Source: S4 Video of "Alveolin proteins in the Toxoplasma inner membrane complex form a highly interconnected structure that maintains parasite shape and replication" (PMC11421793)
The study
The authors work on Toxoplasma gondii, a single-celled parasite. Beneath its plasma membrane lies the inner membrane complex, flattened membrane sacs supported by a network of filament-like proteins called alveolins. They delete the gene for one alveolin, IMC6, and compare the knockout with wild-type and complemented parasites in several assays, including movement.

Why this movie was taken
It is a close-up of the knockout (Δimc6) in a 3D motility assay. Parasites were mechanically released from human fibroblasts, mixed into a Matrigel-based gel in a flow chamber, and warmed before imaging. The view appears to be the brightfield imaging described in the methods (60X objective, stacks of 21 slices 1 µm apart, 40 ms per slice); there is no colour marker. Whether the movie shows one focal plane or a projection is not stated. Single grey panel with black side borders. The printed clock runs from 0 to about 1 min 40 s over 120 frames, about 0.84 s apart. Scale bar 10 µm.

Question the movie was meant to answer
How, if at all, do parasites without IMC6 move through a 3D gel, and what path do they take?

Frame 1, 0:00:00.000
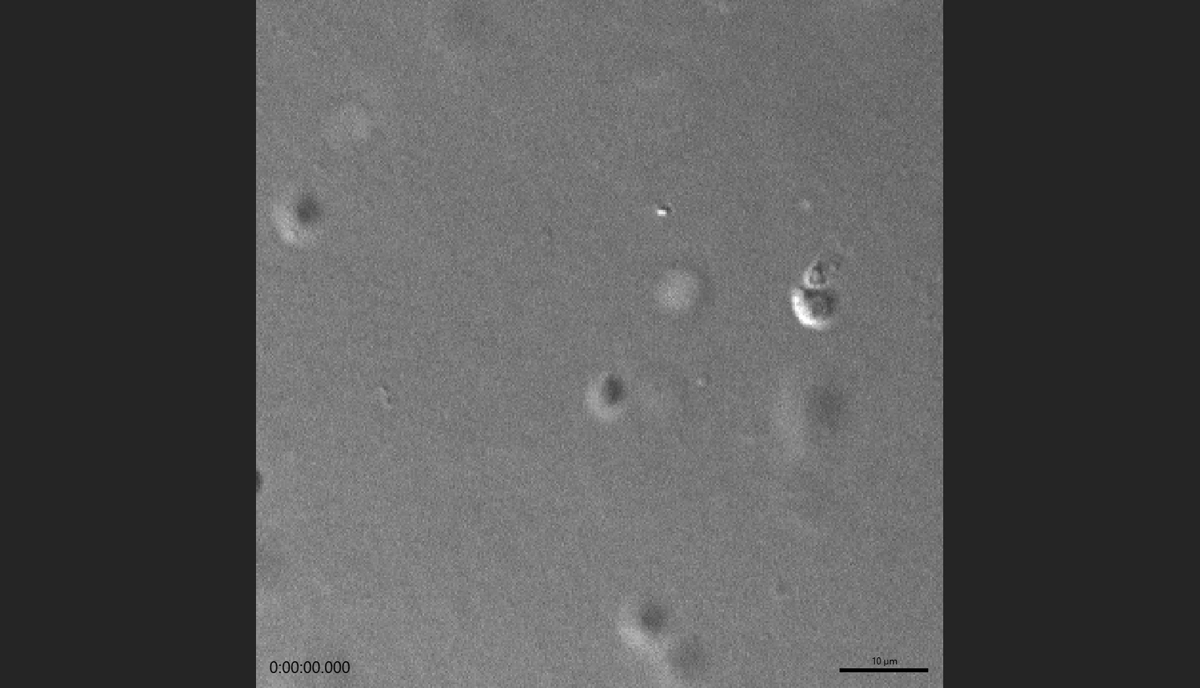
These are *Toxoplasma* tachyzoites, extracellular and suspended in gel, that must glide to travel. Normally a tachyzoite is a crescent about 7 µm long and 2 µm wide. Myosin A, anchored in the inner membrane complex, pulls actin filaments rearward; these are coupled to adhesins that grip the matrix, so the cell advances apical end first. In Matrigel, wild-type parasites are known to follow corkscrew-like paths, usually attributed to their curved, chiral body and spiralling cortical microtubules. The alveolin network beneath the membrane sacs stiffens this cortex. Removing IMC6 therefore asks whether the motor still produces thrust when its scaffold is altered, and whether the body still steers that thrust into a helix.

At time zero the parasites lie scattered and well separated at different depths, so most are blurred. Several look like compact, rounded bodies roughly 4–5 µm across rather than slender crescents, which would fit a weakened cortex, although defocus or an end-on view could also round them. The one sharply focused body is a plump, round cell with a smaller granular piece against it, perhaps a second parasite, a residual body or host debris. A single frame cannot show which cells are alive or motile.

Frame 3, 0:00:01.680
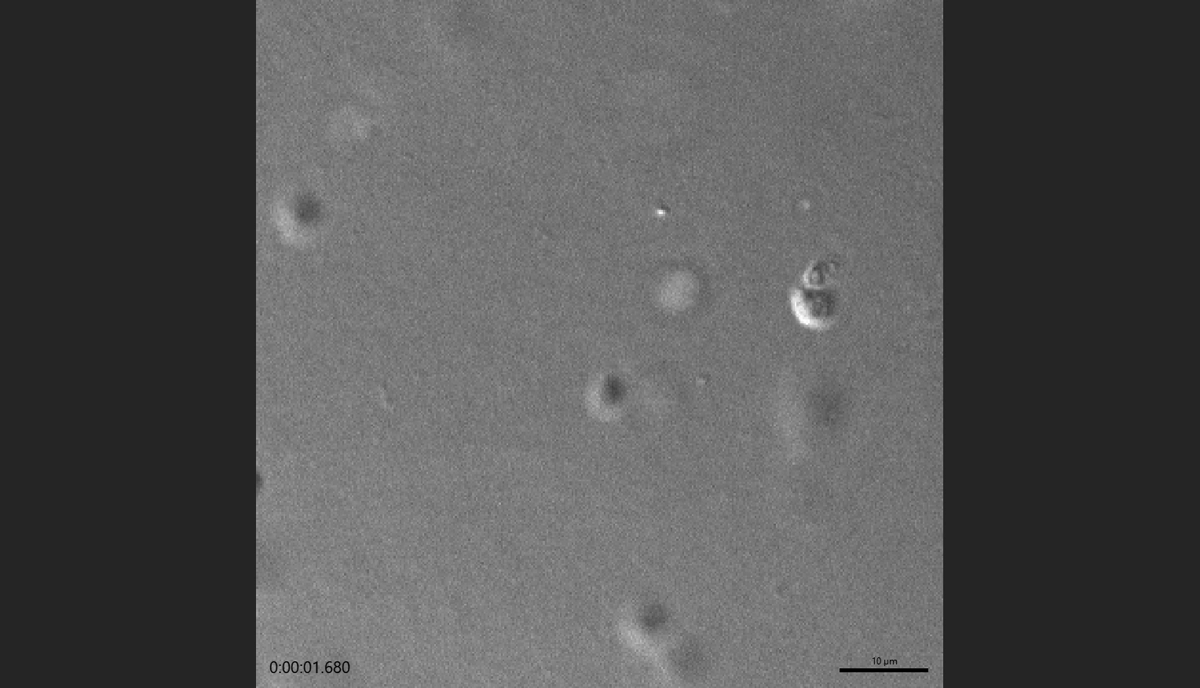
No parasite has visibly glided in these first 1.7 seconds: each keeps its place and orientation, and none comes into or goes out of focus enough to suggest travel toward or away from the viewer. Moving wild-type tachyzoites in Matrigel average about 0.6 µm per second, with peaks near 2 µm per second (PMC3906025), so a cell gliding steadily should already have shifted by about 1 µm.

The stillness does not yet point to a failed motor. Gliding is episodic even in wild-type parasites, starting when calcium signalling triggers adhesin secretion and actin assembly, and some cells never start during a recording. These cells may be between bouts, not activated, or dead. The lack of shared drift suggests that the gel is holding them steady, so a later displacement of one cell relative to its neighbours would be good evidence of self-propulsion.

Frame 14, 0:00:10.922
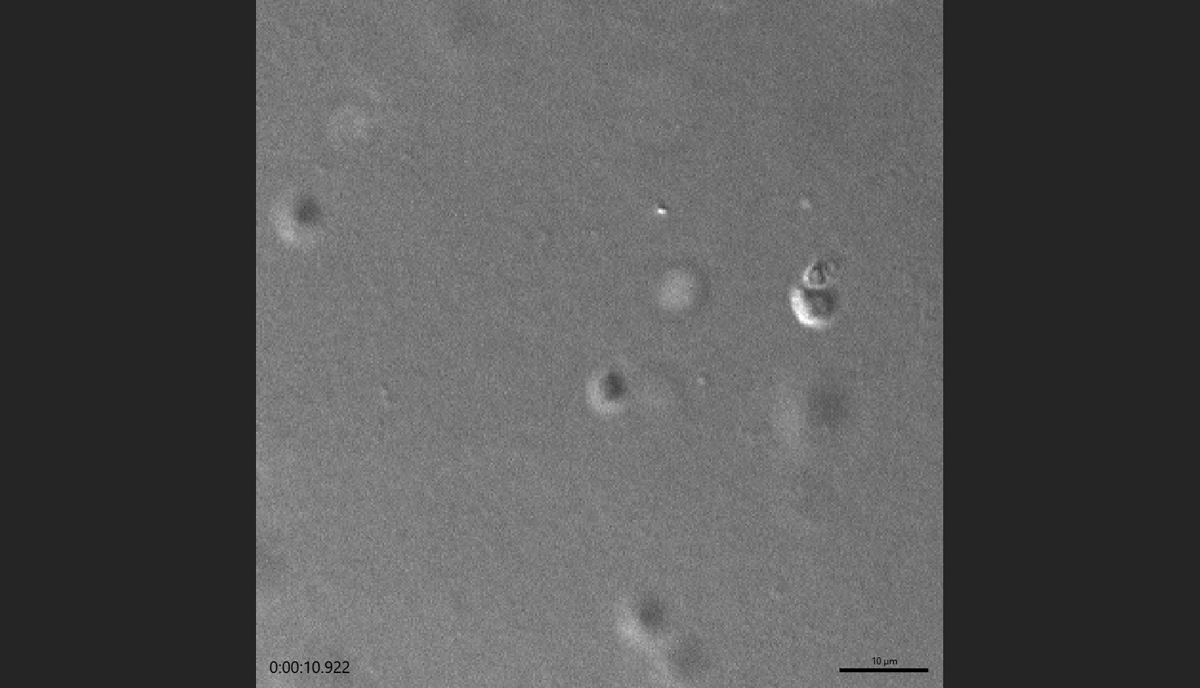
None of the parasites fully in view clearly glides during these 9 seconds. At the wild-type average of about 0.6 µm per second, a continuous bout would have carried one about 5 µm, most of a body length, yet each keeps its place to within about half a micron. The plump, focused pair shifts by less than 0.1 µm, so the gel and stage are nearly still. The central cell shifts by up to 0.4 µm, which is too close to measurement noise to call gliding.

The possible exception is a dark body clipped by the edge of the field, beyond the solitary blurred parasite. It holds until about 6 s, then shrinks back and has almost gone by 11 s. It may be a parasite gliding out of view or to another depth, but too little of it shows to identify it or trace a path. The others remain idle, consistent with cells not triggered to secrete adhesins and assemble actin, or no longer viable; their stillness alone does not implicate IMC6.

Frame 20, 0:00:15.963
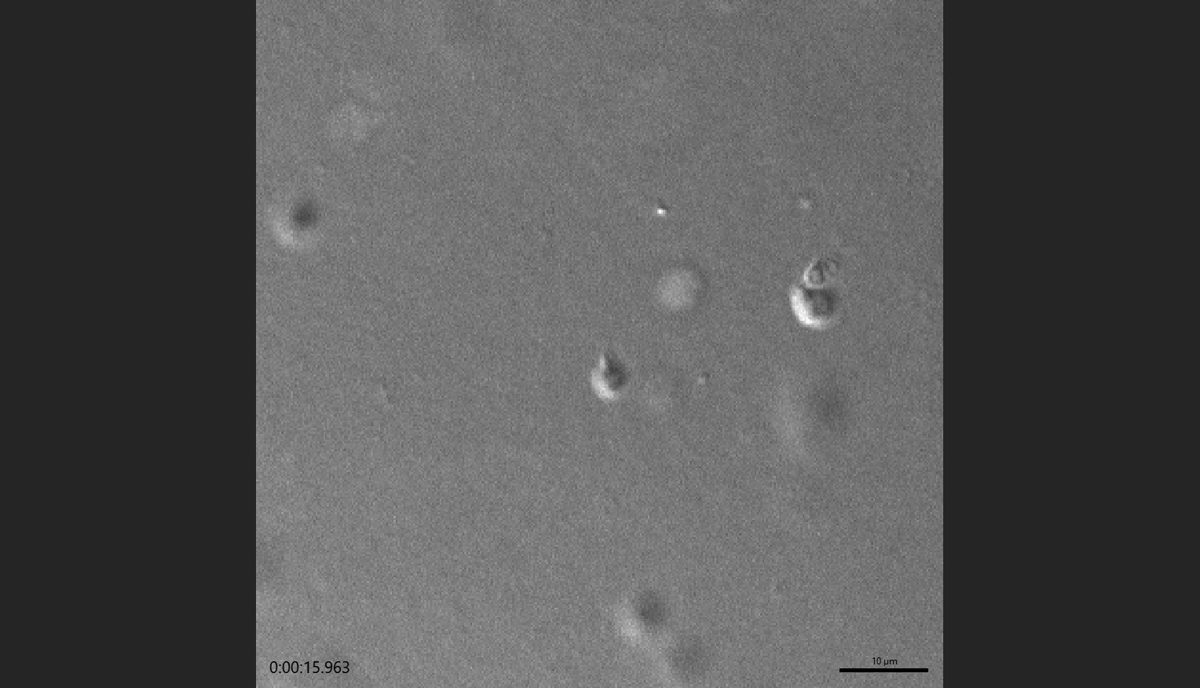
The central parasite has begun to move by itself: over 5 seconds it creeps about 1.5 µm while sharpening steadily into focus. The small speck just beside it and the plump pair stay in place, so gel drift no longer explains its motion. The motor therefore probably still delivers thrust to the gel without IMC6. The change in focus means it is also moving or tilting in depth, so its in-plane rate, roughly 0.3 µm per second, underestimates its true speed.

As it sharpens, the cell proves to be a short, plump teardrop whose narrow tip points along its travel. This tip is probably the apical end, where the conoid sits and adhesins are secreted, which would fit normal apical-first gliding. The stubby outline strengthens the case that the rounded shape is real, though a tilted body would also look short.

The displacement is well under a body length, too little to tell a helix from a straight path. The other parasites show no clear gliding.

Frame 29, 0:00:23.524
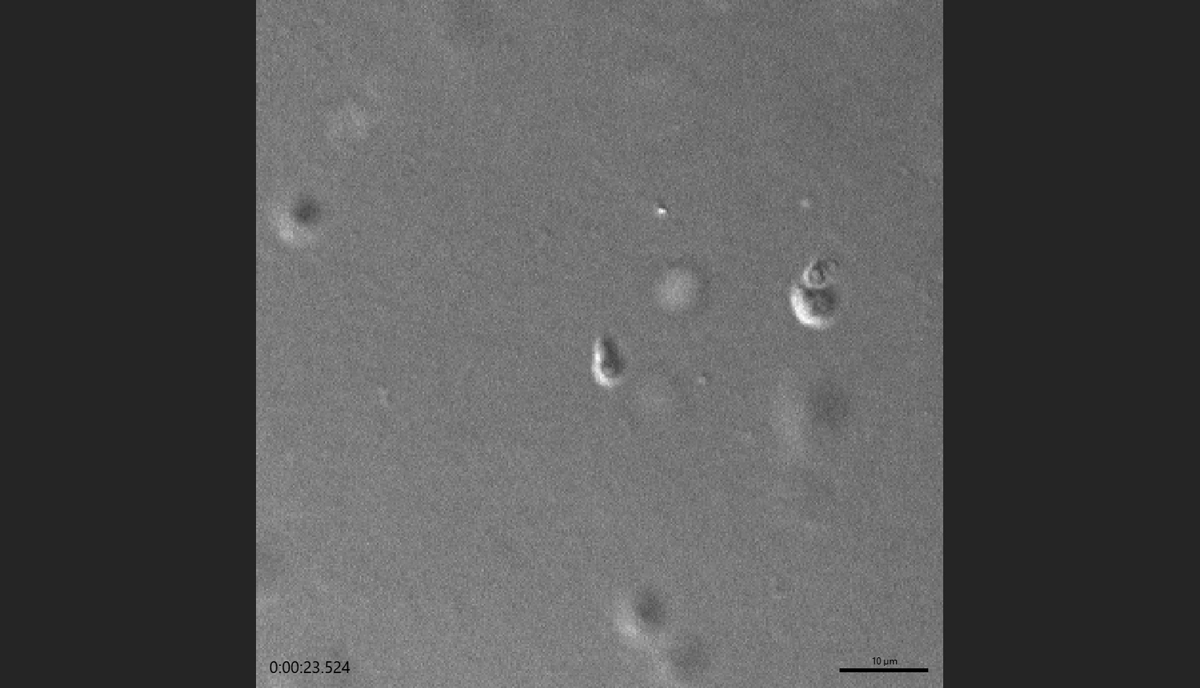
The central parasite creeps on with its narrow end leading, advancing about 1.8 µm while the plump pair holds still. Most of this comes in the first 5 seconds, at about 0.3 µm per second; it then slows to about 0.1 µm per second. The motor therefore delivers sustained thrust against the gel rather than a brief twitch, but progress is weakening. Moving wild-type cells average about 0.6 µm per second (PMC3906025), yet any motion in depth is missed, and one parasite cannot show that losing IMC6 slows gliding.

The cell now looks longer and slimmer, about 6–7 µm by 4 µm, as the thin tip fills out behind its leading point and sharpens. It has probably levelled into the focal plane, rolled about its long axis, or both. Squeezing forward through the gel would also slim it: wild-type tachyzoites pass through a stationary ring of attachment that narrows the body, front first (PMC9839348). It still looks broader than a typical tachyzoite.

Its track is nearly straight so far, but at about 3.5 µm since it began to move, it is too short to exclude a helix. The other parasites show no clear gliding.

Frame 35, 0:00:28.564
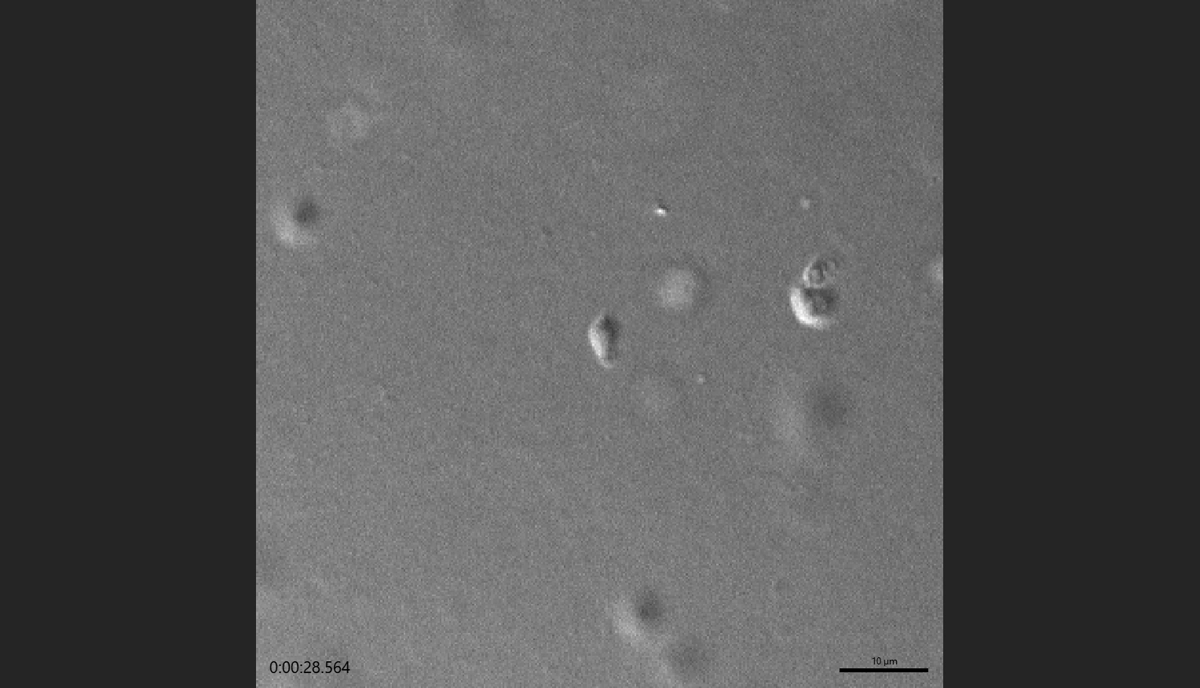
The central parasite speeds up: it advances about 2.7 µm in the plane, creeping at roughly 0.1–0.5 µm per second until 27.7 s, then covering about 1.35 µm in the last 0.84 s. That is 1.6 µm per second, near the 2 µm per second peaks of wild-type cells (PMC3906025), so without IMC6 the motor can still deliver brisk thrust, and the earlier slow rates were not this cell's limit.

Its outline changes as it accelerates. The front swells until a slight waist appears, then the bulk lies toward the front and a narrower rear trails behind, reversing the earlier teardrop. This is the sequence expected if the body is passing through a stationary ring of attachment to the gel: every wild-type tachyzoite analysed in one 3D study did so, moving faster once the constriction was past the midpoint (PMC9839348). No marker shows a ring here, and rolling of a curved body could look similar. The track still shows no clear sideways swing.

A second, blurred body enters the field between about 26 and 28 s, beyond the plump pair. It was not there before and its neighbours hold still, so it is probably another gliding parasite. The others stay put.

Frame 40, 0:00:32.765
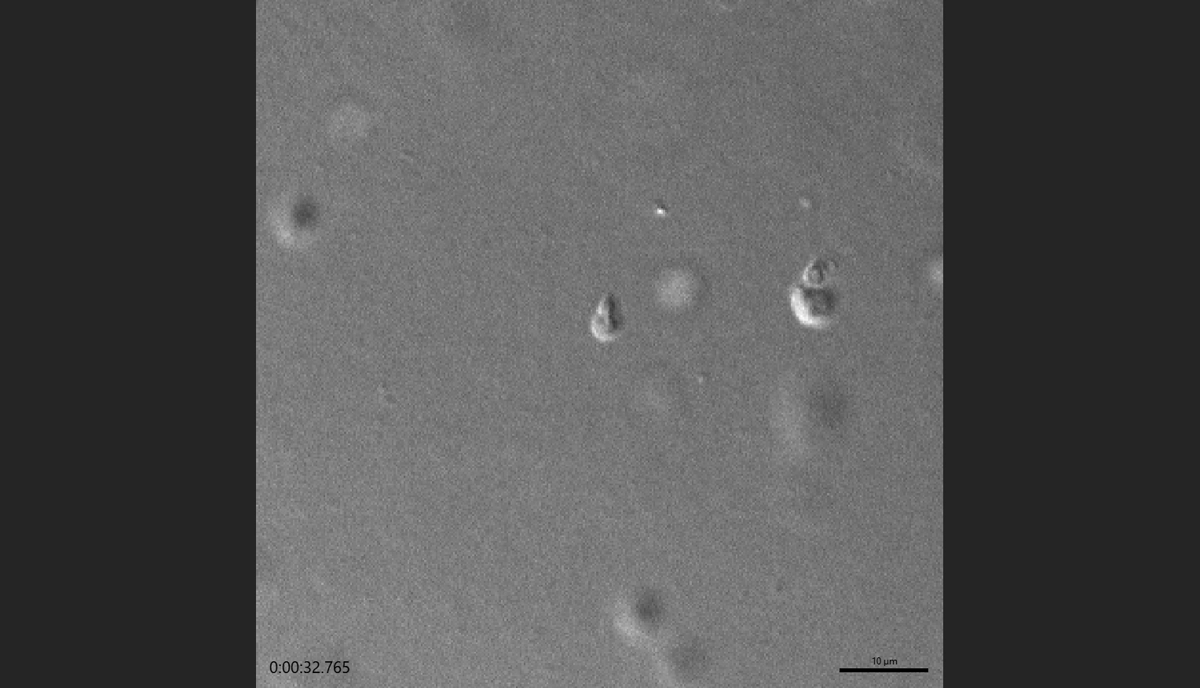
The central parasite keeps gliding but brakes. It advances about 2.1 µm in the plane, first at close to 1 µm per second, then at roughly half that or less, so the fast step was a short surge within continuing motion. Such stop-and-go thrust could reflect uneven adhesin engagement or gel resistance; bursts of speed are also normal in wild-type cells (PMC3906025).

Its shape reverses again: the narrow rear rounds up and catches up with the front, the cell shortens slightly, and a slender tip now leads a bulbous rear. The likely reading is that the rear slipped free of one constriction while the apical end entered the next; in wild-type parasites a new constriction often begins as soon as the last one ends (PMC9839348). An unusual softness of the cortex is therefore not needed to explain it. Rolling of an asymmetric body may contribute, and the ridge of contrast now running along the front half favours some rotation.

The track now exceeds a body length without a clear sideways swing, though swings in depth would be missed. The second parasite, beyond the plump pair, inches inward by about half a micron, far more slowly than it entered.

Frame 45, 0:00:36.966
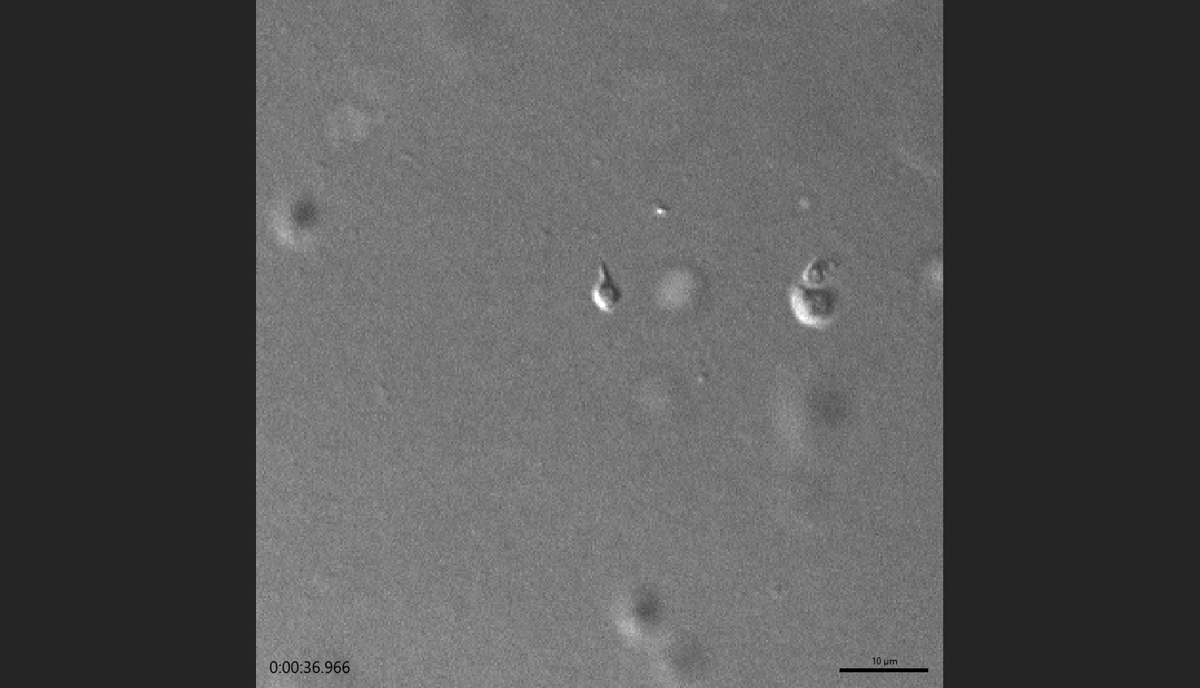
The central parasite glides in a lurch rather than steadily. It almost stalls for the first 0.84 s, then covers about 2.3 µm in the next 1.7 s, peaking near 1.7 µm per second between 34.4 and 35.3 s, before slowing to 0.5–0.7 µm per second. Without IMC6, the motor can therefore still drive a step close to the wild-type maximum.

During the stall the body develops a waist between two lobes. After the jump it has a thin front about 2 µm long and a rounded rear. A waist also came just before the surge near 28 s, so the sequence is recurring: the body is held while it crosses a constriction, then is released. Wild-type tachyzoites do the same (PMC9839348), so this looks like the normal gliding cycle rather than a sign of a soft cortex. A rolling, bent body could contribute to the changing profiles.

The cell stays sharp and its midline barely moves sideways, although the tip now angles slightly. This favours a nearly straight path over a wide helix; a tight one remains possible.

A faint, blurred body at the opposite edge of the field fades out by about 35 s and does not return, perhaps a third parasite leaving. The second parasite, beyond the plump pair, still inches inward.

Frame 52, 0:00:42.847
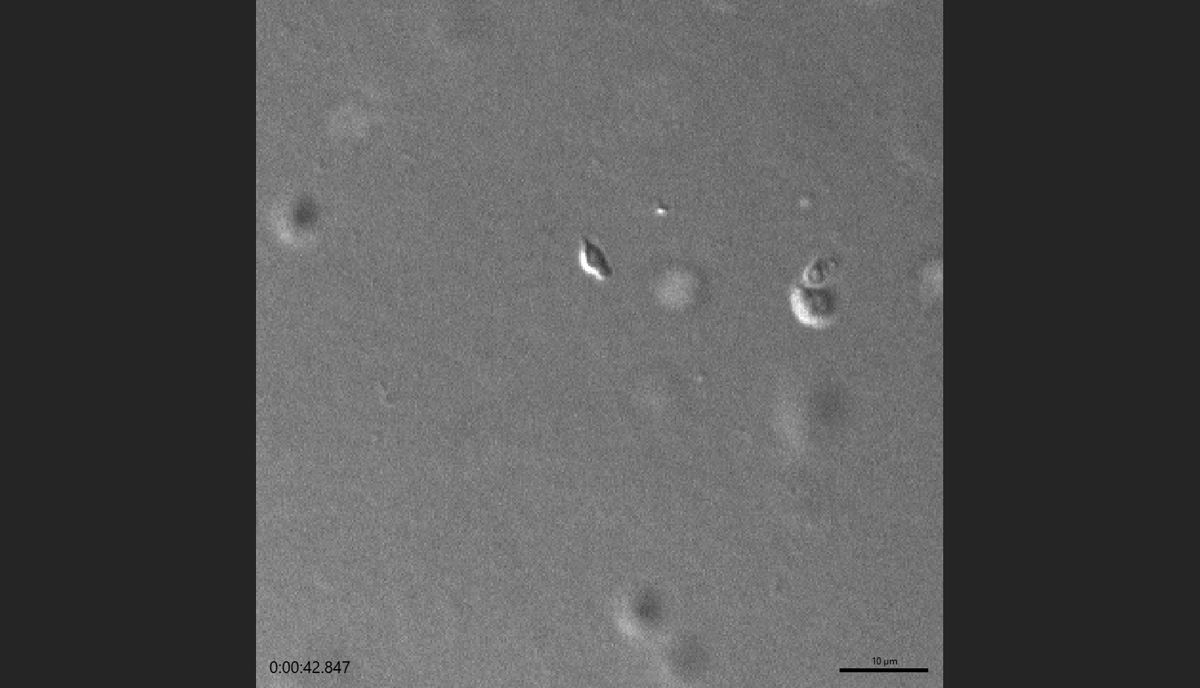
The central parasite repeats its squeeze-and-surge cycle and now also turns. It creeps at roughly 0.5 µm per second until about 42 s, then advances about 1.5 µm in the last 0.84 s. This surge follows those near 28 and 35 s by similar intervals, making pulsed thrust more likely than random stalling. The interval of about 7 s also matches the average time a wild-type tachyzoite takes to pass through one constriction, 6.8 ± 5.2 s (PMC9839348).

During the creep the thin front fills out and the bulbous rear shrinks through a waist, leaving a broad front and a tapered rear. The rear now lies about where the narrow neck began, as expected if the cell were passing through a narrow site fixed in the gel. That favours a stationary attachment ring or tight gel pore over rolling alone, though neither is labelled. Either way, the IMC6-deficient body deforms without losing propulsion.

The long axis has swung about 25° and the track bends with it, so "nearly straight" no longer holds. This could be part of a helical turn or a deflection by the gel; one bend cannot decide. The second parasite, beyond the plump pair, creeps inward by another half micron; the others stay idle.

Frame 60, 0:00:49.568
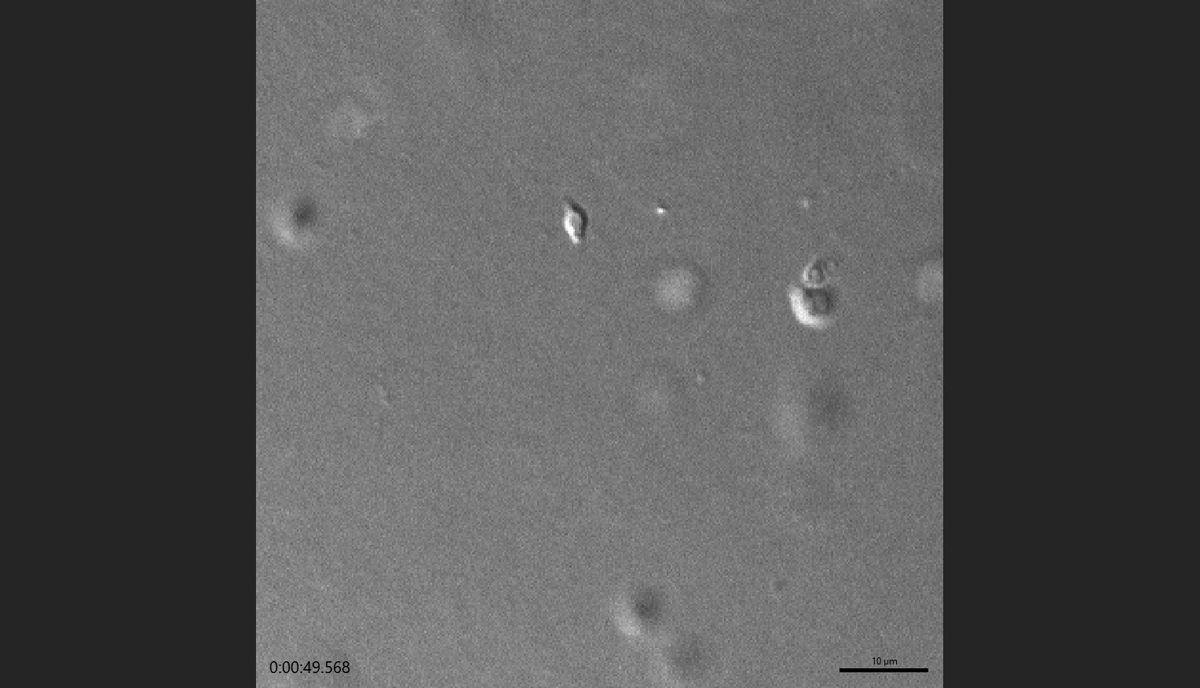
The central parasite completes another full squeeze-and-surge cycle, advancing about 4.7 µm in the plane. The previous surge carries on for one frame. The cell then brakes to about 0.3–0.6 µm per second while a slender front leads a bulbous rear. A waist divides it into two lobes by 48.7 s, and it jumps about 1.2 µm in the last 0.84 s, ending with a broad front and a tapered rear.

Surges now recur roughly every 7 s, each cycle advancing the cell by most of a body length. The waist stays nearly fixed in the gel as the body's bulk moves forward through it, supporting a stationary attachment ring or pore that the cell clears before engaging the next. Rolling may still contribute: wild-type speed is known to oscillate along the corkscrew (PMC3906025).

The long axis swings back by about 20°, undoing most of the turn made around 42 s, and the track straightens with it. A swing out and back is what a helix would look like from the side, and it makes steering more likely than a single chance deflection, but the swing is small and no complete helical turn is shown. The second parasite, beyond the plump pair, inches inward by about half a micron; the others stay idle.

